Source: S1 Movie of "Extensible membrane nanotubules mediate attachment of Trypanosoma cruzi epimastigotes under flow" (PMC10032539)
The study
The authors let epimastigotes, the flagellated form that lives in the gut of the insect vector, attach to the floor of a parallel-plate flow chamber, apply controlled shear stress by pumping PBS, and use several types of microscopy to study how attached parasites respond mechanically to flow.

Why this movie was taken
It follows one surface-bound epimastigote (DA isolate, TcI genotype) exposed to a shear stress of 0.62 pN/µm2, with flow stopped later. The frames at which flow starts and stops are not marked, and the flow direction is not stated. It is a single-panel, greyscale transmitted-light view with no fluorescent marker; the related still figure was taken at 100x, but whether this movie is phase contrast or DIC is not stated. The paper says epimastigotes swim flagellum-first and first attach by the anterior tip of the flagellum. Videos were generally taken at 10 frames per second; no clock is printed. Scale bar 20 µm.

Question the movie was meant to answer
Do the position, shape, surface connection and flagellar movement of an attached epimastigote depend on fluid flow, and if so, how?

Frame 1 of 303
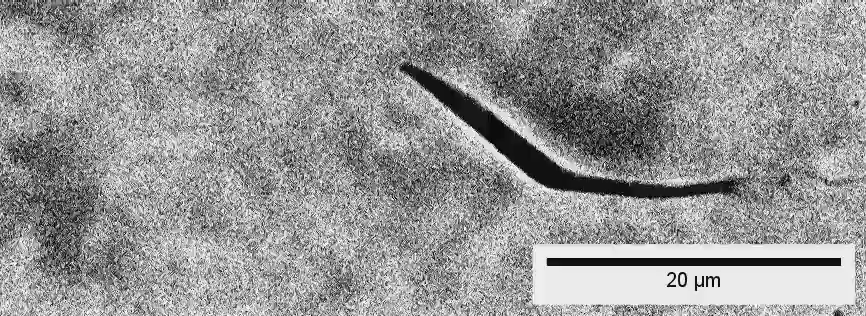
An epimastigote is a spindle-shaped cell driven by a single flagellum, which emerges from a pocket ahead of the nucleus, runs attached along the anterior body and extends beyond it. From other work, its axoneme and paraflagellar rod generate and shape the beat, while a corset of subpellicular microtubules keeps the body stiff but bendable. In the vector gut, flagellar adhesion holds the parasite against moving fluid. Here, shear tests whether that hold behaves as a fixed anchor, a pivot or a yielding tether, and whether the beat persists under load.

This parasite lies extended, with a thick portion tapering to a free point, probably the posterior end, and a bend of roughly 40° leading into a slimmer portion. Together they span about 25 µm. A faint smudge a few micrometres long lies just ahead of the slim end, so the free flagellum is probably there, blurred because it is beating faster than the camera or lies out of focus. A thin wavy thread farther on could be surface residue or a tether. Attachment is known from the experiment, but its site is not visible. The bend could reflect active beating, drag around an anchor or resting curvature; one frame cannot separate these or show whether flow is on.

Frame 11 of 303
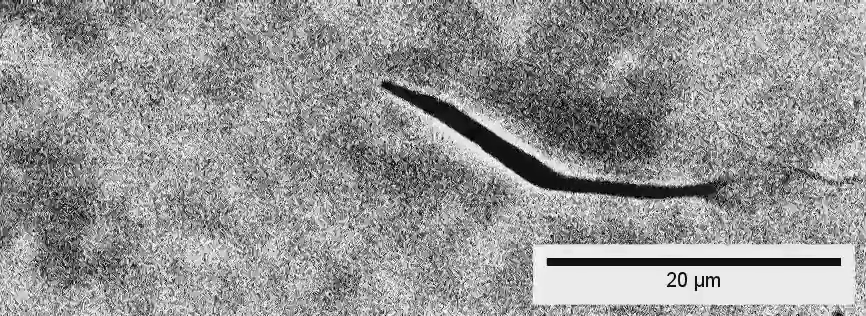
The epimastigote's free flagellum is already beating, while its body begins to swing about a held anterior side. Just ahead of the slim end lies a persistent fan-shaped blur roughly 2–3 µm long and 2 µm wide, often with forked edges, as expected from a flagellum beating several times within one exposure; in free-swimming epimastigotes the beat runs at 10–15 Hz (PMC4636178). The slim anterior body does not shake with it, so this beat is small or confined to the distal flagellum.

For about the first half of the interval the body barely moves. Then the presumed posterior tip sweeps almost 2 µm, away from the flagellar side and toward the line of the slim portion, and the main bend opens from roughly 40° to 30°. The bend itself shifts by well under 1 µm, and the tip develops its own slight curve, so the body flexes rather than turning as a rigid rod. Drag from starting or fluctuating flow could drive this swing, as could beat forces transmitted to the body; flow remains unproven. The wavy thread beyond the blur stays in place, which favours surface residue over part of the beating flagellum.

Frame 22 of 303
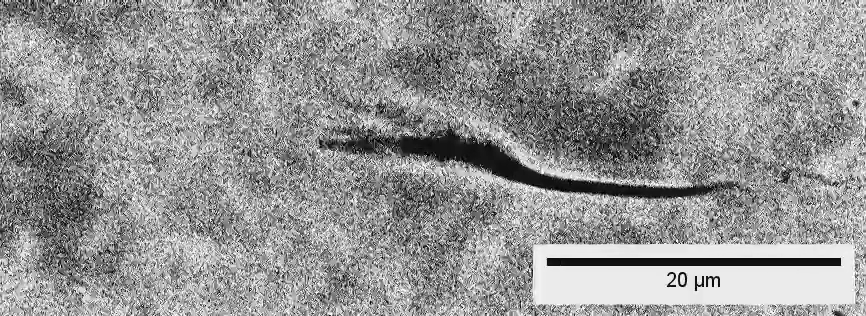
The epimastigote's body swings around a held anterior side while its distal flagellum still beats, behaving more like a pivot than a rigid anchor. At first the presumed posterior tip moves slowly away from the flagellar side, roughly 3 µm over most of the interval, while the thick body bows into a shallow S. In the last couple of frames it whips almost 4 µm toward the line of the slim portion, fast enough to blur the tip. The main bend and slim portion hardly move, so force is probably resisted there or farther along the flagellum.

The fan of blur ahead of the slim end persists through most of the interval. In the last two frames it thins to a single curved filament, so the beat is slowing or losing amplitude just as the body whips round. The visible span lengthens by about 2 µm before the whip, from straightening of the body and perhaps from flagellum becoming sharp enough to see. Drag aligning a tethered cell would explain the whip; a strong flagellar beat is less likely, because the visible beat is fading, and flow remains unproven. The wavy thread does not move with the cell, so it is probably surface residue.

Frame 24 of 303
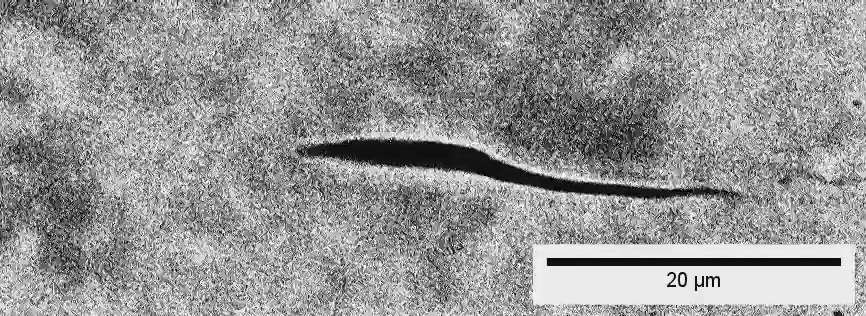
The epimastigote ends its whip and settles into a straighter, sharply outlined posture, its visible flagellar beat subsiding and its body drawn back from the flagellar side. Where a fan of blur lay ahead of the slim end, a single thin flagellum is now resolved. It flips its curvature once, dipping about 1 µm before partly recovering, which looks like a last slow bend or a passive deflection.

Over two frames, about 0.2 s if recorded at 10 frames per second, the presumed posterior tip and the main bend both retreat by roughly 1–2 µm. The visible cell lengthens to about 30 µm, mainly because its bends flatten and the flagellum can now be seen. Because tip and bend move together, this is mainly body displacement, probably taking up slack against an anterior tether. Drag toward the posterior end would align the cell, pull it back and straighten its flagellum together, so flow onset is likely here, but it is not shown directly; an active stop of the beat followed by relaxation remains possible. The flagellum now points to one side of the stationary wavy thread, across a gap, so that thread is probably residue.

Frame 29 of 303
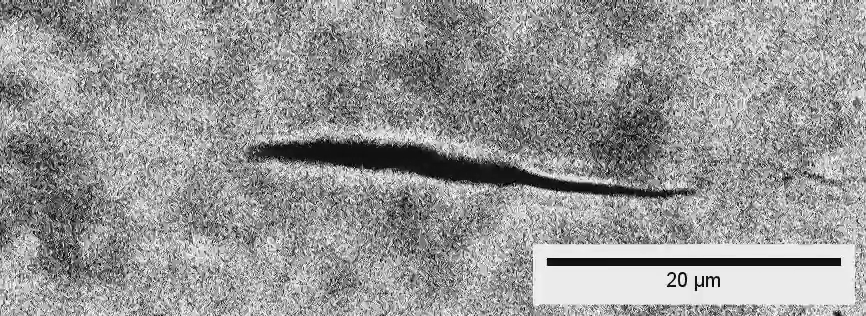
The epimastigote now slides bodily posterior-first, so its hold is yielding, paying out slack or slipping. The presumed posterior tip retreats about 3.3 µm and the slim end about 3 µm, at a nearly steady 0.6–0.7 µm per frame (6–7 µm/s at 10 frames per second), while visible length stays near 30 µm. The body is therefore translated rather than stretched. The flagellum is a single sharp filament with no beat envelope, so backward beating is an unlikely engine; drag on a compliant tether fits better. The motion has not clearly slowed, as it should when a tether tightens. The earlier pivot within the slim portion no longer fits.

The flagellar end hooks briefly, then straightens, while a thickened shoulder spreads forward from the main bend. This is probably a twist or roll of the flattened anterior body, perhaps driven by the attached flagellum; passive rotation could look the same. The wavy thread stays put as the cell leaves it behind, as surface residue would. Toward the end of the interval a separate, very faint straight line becomes detectable beyond it, roughly along the cell's axis. It could be the tether, though no link to the flagellum is visible yet.

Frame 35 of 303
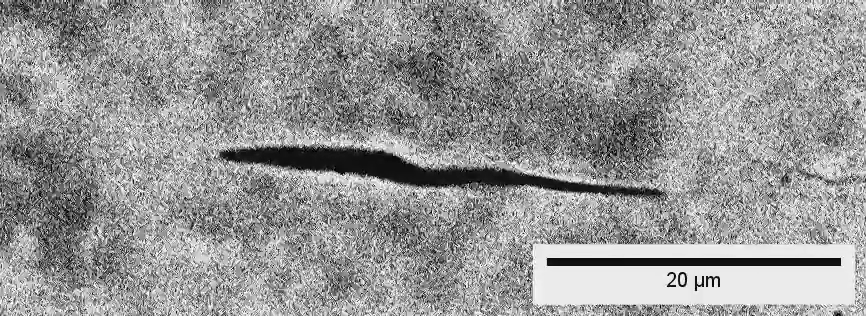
The epimastigote's posterior-first slide is slowing, as expected if its attachment is tightening, and a straight filament is now detectable along the line of pull. It runs on the same axis as the slim end, passes beside the stationary wavy thread and continues past it, so it is a better tether candidate than that thread, which is probably residue. The filament stayed undetectable while the cell sat bent and beating; it may have been slack, out of focus or not yet drawn out.

Both ends retreat only about 2 µm over these six frames, roughly half the earlier pace, and the slim end moves least in the last step. Length stays near 30 µm, so the body is still translating rather than stretching. Rising tension in a compliant tether fits the deceleration better than unimpeded drift, though weaker drag could also slow it, and flow is still not shown directly. While it slows, the anterior body first narrows, then between frames 33 and 34 takes on a sharp S-bend just ahead of the thick portion, which persists in frame 35. Pulling alone should straighten a tethered cell, so this probably reflects a bend driven by the attached flagellum, or a roll bringing a curved, flattened side into view.

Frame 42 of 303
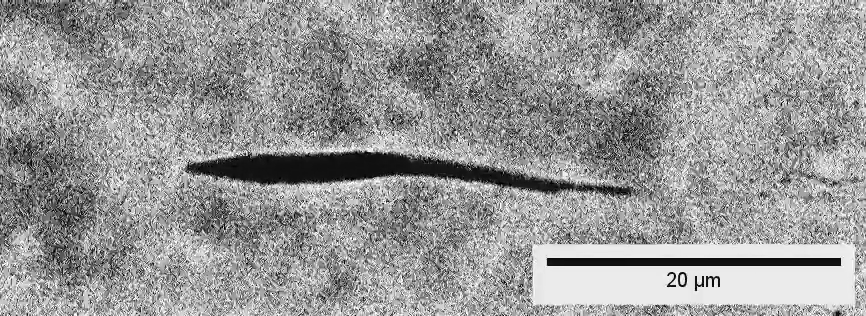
The epimastigote keeps sliding posterior-first while its probable tether lengthens. Both ends retreat about 2–2.3 µm over seven frames, roughly 0.3 µm per frame (3 µm/s at 10 frames per second), and length stays near 30 µm. A small dark bead on the straight filament far ahead of the cell also moves toward the cell, but by only about 0.7 µm, and a second bead farther out by less still. Filament material is therefore being pulled, yet most of the new length must appear between the first bead and the flagellum. A membrane tube drawn out of the cell surface while its outer part stretches or slips slightly would do this; simple slip of a distal anchor would move the beads as far as the cell.

The S-bend ahead of the thick body softens, partly returns at frame 40, and by frame 42 gives way to a smooth arch as the posterior body tilts the other way. Such a reversible change under a steady slide points to active bending by the attached flagellum or rolling of a curved body, rather than simple pulling. The anterior body now steps down to a thin terminal stretch of about 5 µm, probably free flagellum, with no beat envelope.

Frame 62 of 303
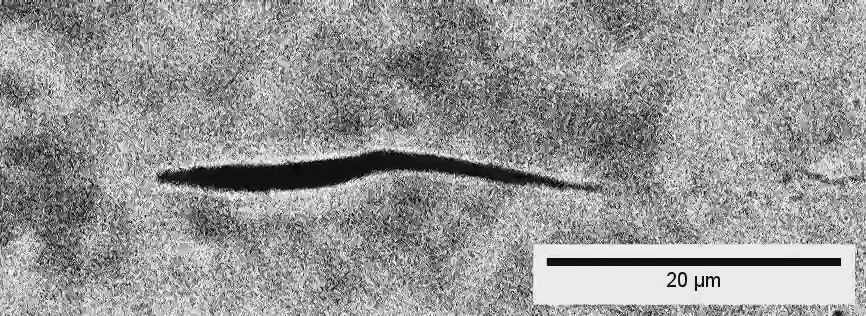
The epimastigote's slide is fading to a creep, as expected if a compliant attachment is approaching balance with the load. Both ends retreat only about 2 µm over twenty frames, at roughly 0.2 µm per frame initially and then 0.05–0.1 (about 1 µm/s or less at 10 frames per second), while length stays near 30 µm. The beads on the straight filament slow in step with the cell, advancing only about 0.6–0.8 µm, so cell and filament are mechanically coupled even though the filament is too faint to follow right up to the flagellum. Falling drag or a viscous, slowly extending tube could produce this curve as well as elastic tightening. If the stated shear is on, fluid 1 µm above the floor should move at hundreds of µm/s, so the cell must be held.

The bend deepens gently and stays near the same place over the floor while the cell slides back, so it shifts forward along the body by about 2–3 µm. A slow flagellar bend, a roll or local surface contact could do this. No rapid beat reaches the body, and none shows at the flagellar end.

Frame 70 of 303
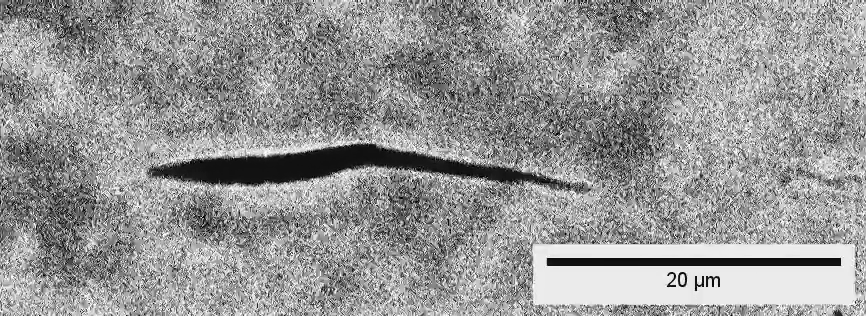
The epimastigote has almost stopped retreating, so load and hold are now close to balance. The presumed posterior tip moves back only about 0.6 µm over eight frames, mostly in the first few, then shifts by no more than the frame-to-frame jitter. The slim end moves back by a similar amount and length stays near 30 µm. The bead on the straight filament advances by only about 0.2 µm, so the filament too has nearly stopped lengthening. This strengthens the tightening-tether reading over steady slip, although weaker drag would also let the cell settle.

The bend moves back about 1 µm early in the interval, slightly ahead of the body, and is sharper by frame 70. Its shift argues against the local surface contact suggested earlier; a roll or slow flagellar bend fits better. Body and bend also drift sideways by about 0.4 µm while the slim end barely shifts sideways, consistent with restraint at or beyond that end, where the filament lies. No regular beat is apparent.

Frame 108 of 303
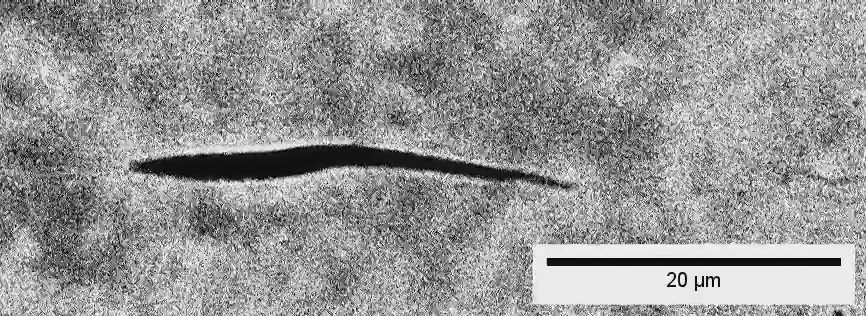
The epimastigote's attachment gives a little further and then holds again, so the balance suggested at frame 70 was temporary. The cell barely retreats until about frame 83. Both ends then move back together by about 0.9–1 µm by frame 95 (roughly 0.7–0.8 µm/s at 10 frames per second), and there is no clear retreat after that. Length stays near 30 µm, so the body is carried rather than stretched. Over the whole interval the bead on the straight filament moves toward the cell by only about 0.5 µm, so part of the yield happens between that bead and the flagellum and part farther out. A tether that is paid out in small steps fits, but a brief rise in drag on an intact tether would look similar.

The bend softens to a broad arch, sharpens again around frame 102 while both ends are nearly still, then eases. Body shape therefore changes without translation, which supports a roll or slow flagellar bending over simple pulling. No large-amplitude beat displaces the body. The second, farther bead fades from about frame 100, so it can no longer be used as a marker.

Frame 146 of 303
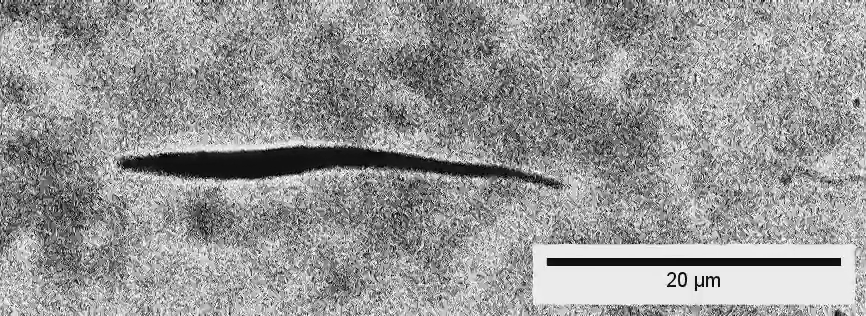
The epimastigote's hold is now creeping: the cell moves slowly and fairly continuously posterior-first. Both ends retreat about 0.7–1 µm over 38 frames, near 0.02–0.03 µm per frame (roughly 0.2–0.3 µm/s at 10 frames per second), while length stays near 30 µm. The bead on the straight filament moves only about 0.2 µm, so most of the yielding occurs between the bead and the flagellum rather than at the far end. With no clear pause beyond frame 114, stepwise slipping looks less likely than slow drawing-out of the tether, though gradually changing drag would look similar. If the full shear is on, drag on a cell this size would be of the order of tens of pN. In neutrophils, membrane tethers form above roughly 35–45 pN and reach about 20 µm (PMC8230032), so a membrane tube is a plausible identity for this filament, but its composition is not shown.

The body arch flattens, while the slim terminal 4–5 µm develops a shallow kink by frame 121, largely loses it by 133, then regains it. This region therefore remains flexible, probably through weak flagellar bending or rolling; no large beat moves the body.

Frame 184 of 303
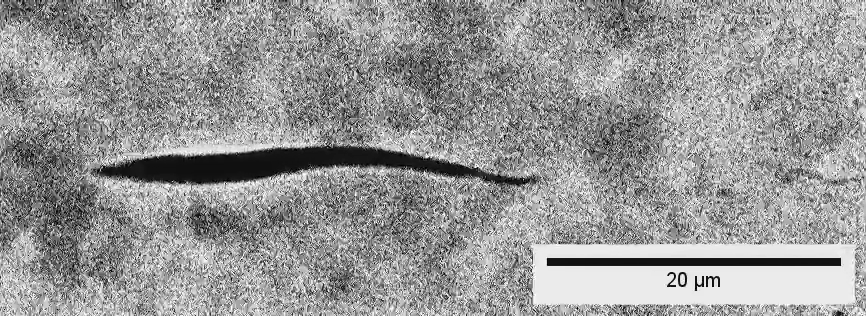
The epimastigote's hold is yielding faster again: both ends retreat about 1.6–1.8 µm over 38 frames, near 0.05 µm per frame (roughly 0.5 µm/s at 10 frames per second), twice the previous pace. Length stays near 30 µm. The retreat is uneven, with the largest shared shift, roughly 0.5–0.9 µm, between frames 171 and 178. The bead on the straight filament now moves about 0.9 µm, half the cell's shift instead of the small fraction seen before. The outer filament is therefore giving too, by stretching or by slipping at an anchor farther away. A passive viscoelastic link under constant load should creep ever more slowly, so an added loss of grip or a rise in drag is probably needed.

The body also changes shape reversibly: a kink ahead of the thick portion is sharp at frame 159, almost flat at 165 and back at 171, then broadens into an arch. By frame 184 the terminal 4 µm forms a thin, differently angled stretch, probably free flagellum. Weak flagellar bending or rolling of a curved body would explain both. No beat envelope is visible.

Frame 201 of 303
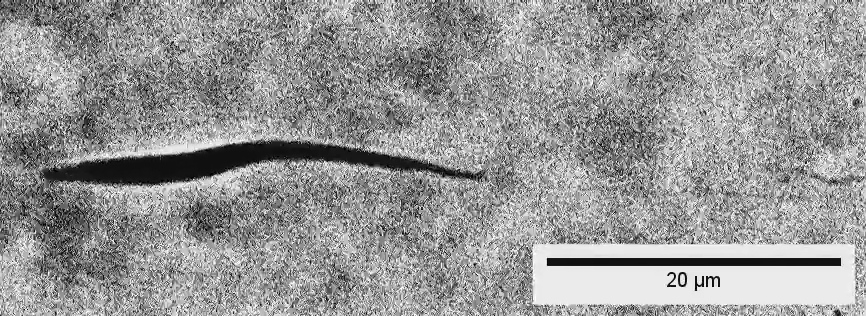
The epimastigote's hold gives way more rapidly, carrying the cell about 3.5 µm posterior-first, and the probable cause is failure at the far end of its tether. Both ends retreat at roughly 0.13 µm per frame until about frame 195, then average over 0.3 µm per frame (more than 3 µm/s at 10 frames per second). At about frame 196 the outer stretch of the straight filament, until then traceable to the edge of view, disappears; what remains ends beside the surface thread, about 22 µm from the cell by frame 201, and looks darker. An outer attachment could have let go and the tether caught again on a nearer one, although a focus change of the filament could also hide its outer part. In neutrophils, breaking a load-bearing tether makes the cell jump downstream (PMC4928115).

The fast phase is not a rigid slide. Between frames 195 and 198 the posterior tip retreats about 1.2 µm but the slim end only 0.5 µm, while the arch flattens and the cell spans about 31 µm. By frame 201 the slim end has caught up with a 1.7 µm jump, and the arch re-forms more strongly at about 30 µm. This order fits a body pulled straight and then springing back on its stiff microtubule corset. A roll, a flagellar bend or increased drag could also contribute.

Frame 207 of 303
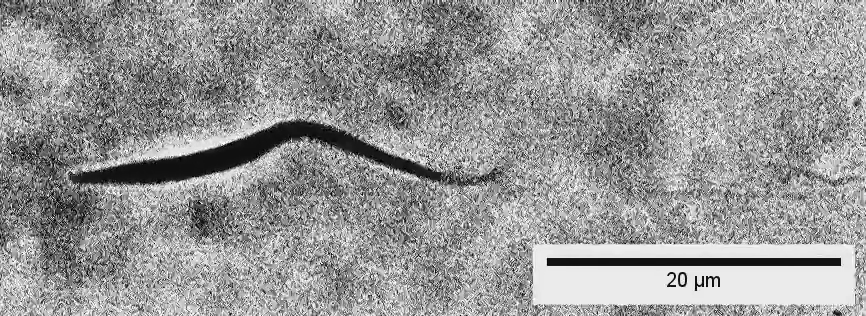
The epimastigote reverses direction and begins to advance flagellum-first, its first sustained move back against the long retreat. The presumed posterior tip barely moves at first, then accelerates to about 0.6–0.7 µm per frame, gaining nearly 2 µm. The slim end wavers, then gains about 1 µm, mostly late. An elastic anterior attachment recoiling as drag falls would explain this, so flow may be stopping; renewed flagellar pulling is also possible. The late acceleration does not favour simple recoil after an abrupt stop, which should start fastest, but a flow that runs down gradually would produce it.

As it advances, the broad arch steepens into a bend of roughly 45°, its crest moving sideways by over 1 µm. Arch recovery at frame 201 may therefore have been early unloading rather than only spring-back during slip. Active bending could contribute. The terminal 4 µm is now thin and hooked, probably free flagellum, so a beat may be resuming. The straight filament ahead of the cell remains in place, ending beside the surface thread; its course lies on the line of the advance, as a recoiling tether should, though its last few micrometres to the flagellum are too faint to follow.

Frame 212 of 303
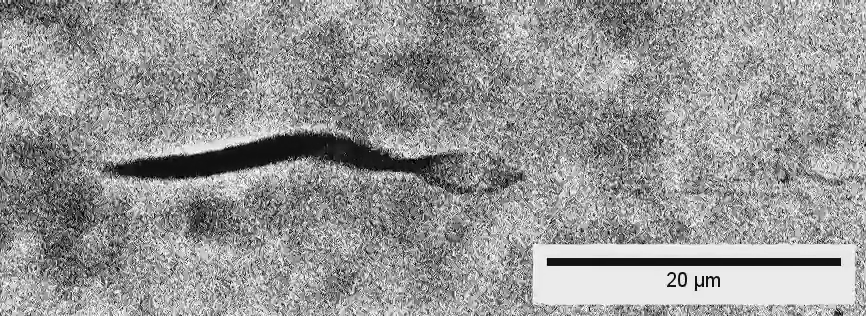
The epimastigote's flagellum is probably beating visibly again while the cell keeps advancing flagellum-first. The terminal 4 µm, a single thin hook at frame 207, becomes faint and patchy from frame 208, then by frame 212 shows two strands enclosing a slender loop about 6–7 µm long. This looks like the envelope of a beat too fast for the camera: epimastigotes beat at about 10–15 Hz (PMC4636178), faster than the probable frame rate. Two flagella or a merging of successive frames could also double the outline. The blur now reaches back into the slim anterior body, where the flagellum runs attached, which supports active bending over passive flutter.

The posterior tip gains about 2.4 µm, in uneven steps of up to nearly 1 µm, and the flagellar tip about 1.5 µm; such unevenness fits beat forces shaking the body. The steep bend opens and its crest drops by more than 0.5 µm, so the steepening at frame 207 was transient. Falling drag could release both the beat and tether recoil; flagellar pulling may now contribute, but a flow stop is only inferred. The straight filament ahead keeps its far end fixed, consistent with a tether that is shortening between that end and the flagellum.

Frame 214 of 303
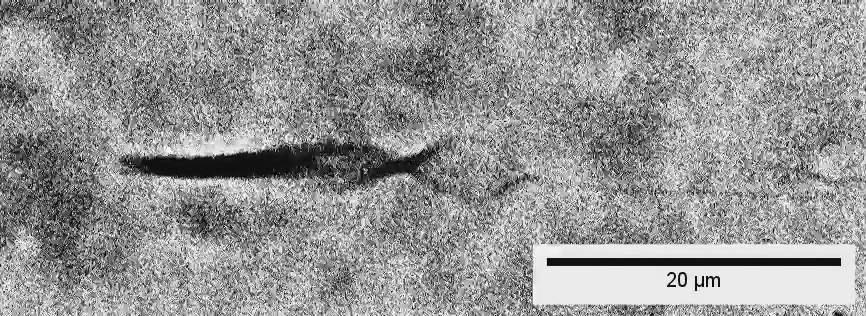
The epimastigote's flagellar beat now shakes the cell body itself. The flagellum runs attached along the anterior body, so a strong beat should bend the body as well as the free tip. In frame 213 the body is still sharply arched, while the free flagellum spreads into a faint patch about 6 µm long. One frame later the anterior body blurs too, its slim end flips from one side of the cell axis to the other, and the arch flattens. The crest drops about 0.8 µm as the presumed posterior tip shifts roughly 0.6 µm the opposite way, a rocking expected from sideways beat forces.

The diffuse patch makes two flagella or simple frame merging less likely than a beat too fast for the camera. The cell still advances flagellum-first: the posterior tip gains about 1 µm, more in the last step as the arch flattens. Flagellar pulling probably contributes, with or without recoil of the straight filament ahead, which remains in place. Reduced drag would permit both, but a flow stop is still inferred.

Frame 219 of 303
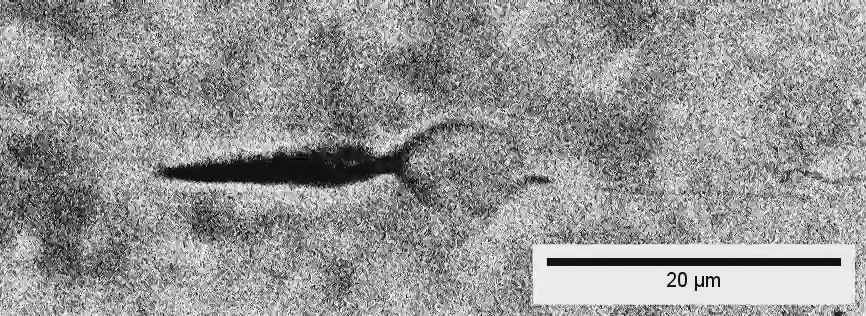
The epimastigote's flagellum now beats at large amplitude, and the body is drawn toward a nearly stationary flagellar tip. The presumed posterior tip advances about 2.6 µm in uneven steps: more than 1 µm in the first frame, a pause, then about 0.5 µm per frame (5 µm/s at 10 frames per second). The small, sharp distal end shifts only about half a micrometre from frame 216 on. Shortening the distance between them needs curvature or slack, and the flagellar envelope opens from about 4 to 6 µm wide between frames 215 and 219. A tip held by the straight filament ahead of it fits this well, though it could also be a low-motion point of the wave.

The dark-edged envelope around a pale centre suggests side-to-side beating faster than the exposure, with the flagellum dwelling at its turning points. A similar opening in the anterior body narrows by frame 219, behind a neck that barely advances. That loop and the segment beyond it span about 10 µm, so the earlier 4–5 µm estimate of free flagellum was probably too short, or the loop includes slim anterior body. Reduced flow remains inferred.

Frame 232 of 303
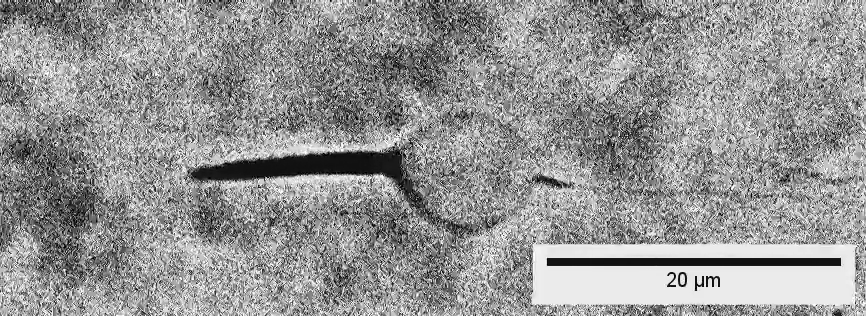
The epimastigote's flagellum keeps beating and its bending spreads back into the anterior body, while the advance slows. The envelope widens from about 6 to 8 µm, becoming almost round. The presumed posterior tip gains about 2.3 µm, fastest before frame 221, then at about 0.15 µm per frame (1.5 µm/s at 10 frames per second). The neck barely advances, so the straight body shortens by roughly 2.4 µm, probably because its front part now bends into the loop. One limb of the loop is usually the thicker and darker, but the other strengthens in some frames, so the anterior body is swinging with a bias to one side rather than held curved. The rest of the body looks thinner and steadier, consistent with less shaking or a roll of a flattened cell.

The distal tip also creeps forward about 1.5 µm, so it is restrained rather than fixed. The straight filament ahead of it is clearer now and keeps its far end beside the surface thread, strengthening the tether reading, although the last stretch to the tip remains faint. Slowing advance fits tether recoil, flagellar pulling or both; reduced flow is still inferred.

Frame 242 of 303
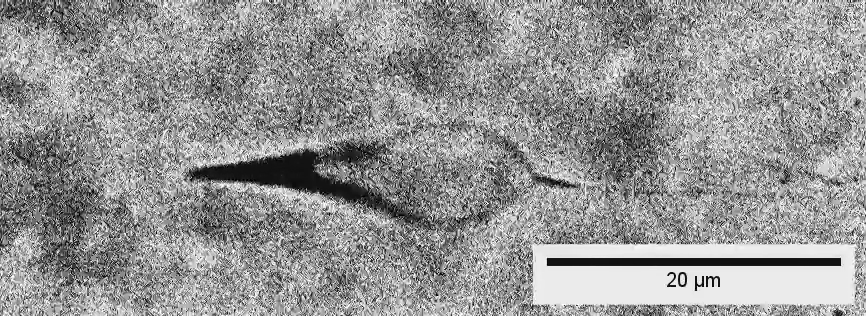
The epimastigote's advance has stalled while its beat strengthens. The presumed posterior tip stays put until frame 240, then slips back about 0.2 µm, while the distal tip creeps forward 0.5 µm. The straight filament still runs ahead of that tip toward its fixed end beside the surface thread. A flexible tether in front of the cell can pull but cannot push, so it could not balance forward thrust; the recoil has probably run out, the beat yields little net thrust, or the flagellum touches the floor.

Up to frame 240 the loop keeps its size, but its darker side changes: one side at frames 235 and 239, the opposite at 240. The anterior body therefore still swings between two positions. By frame 242 the bending reaches farther back: the body forks about 5–6 µm nearer the posterior tip, leaving only some 9 µm unsplit, and the loop lengthens and narrows to about 7 µm. A fork formed within 0.2 s cannot be division. It probably shows the thick body itself swinging within one exposure, although merged frames could exaggerate it.

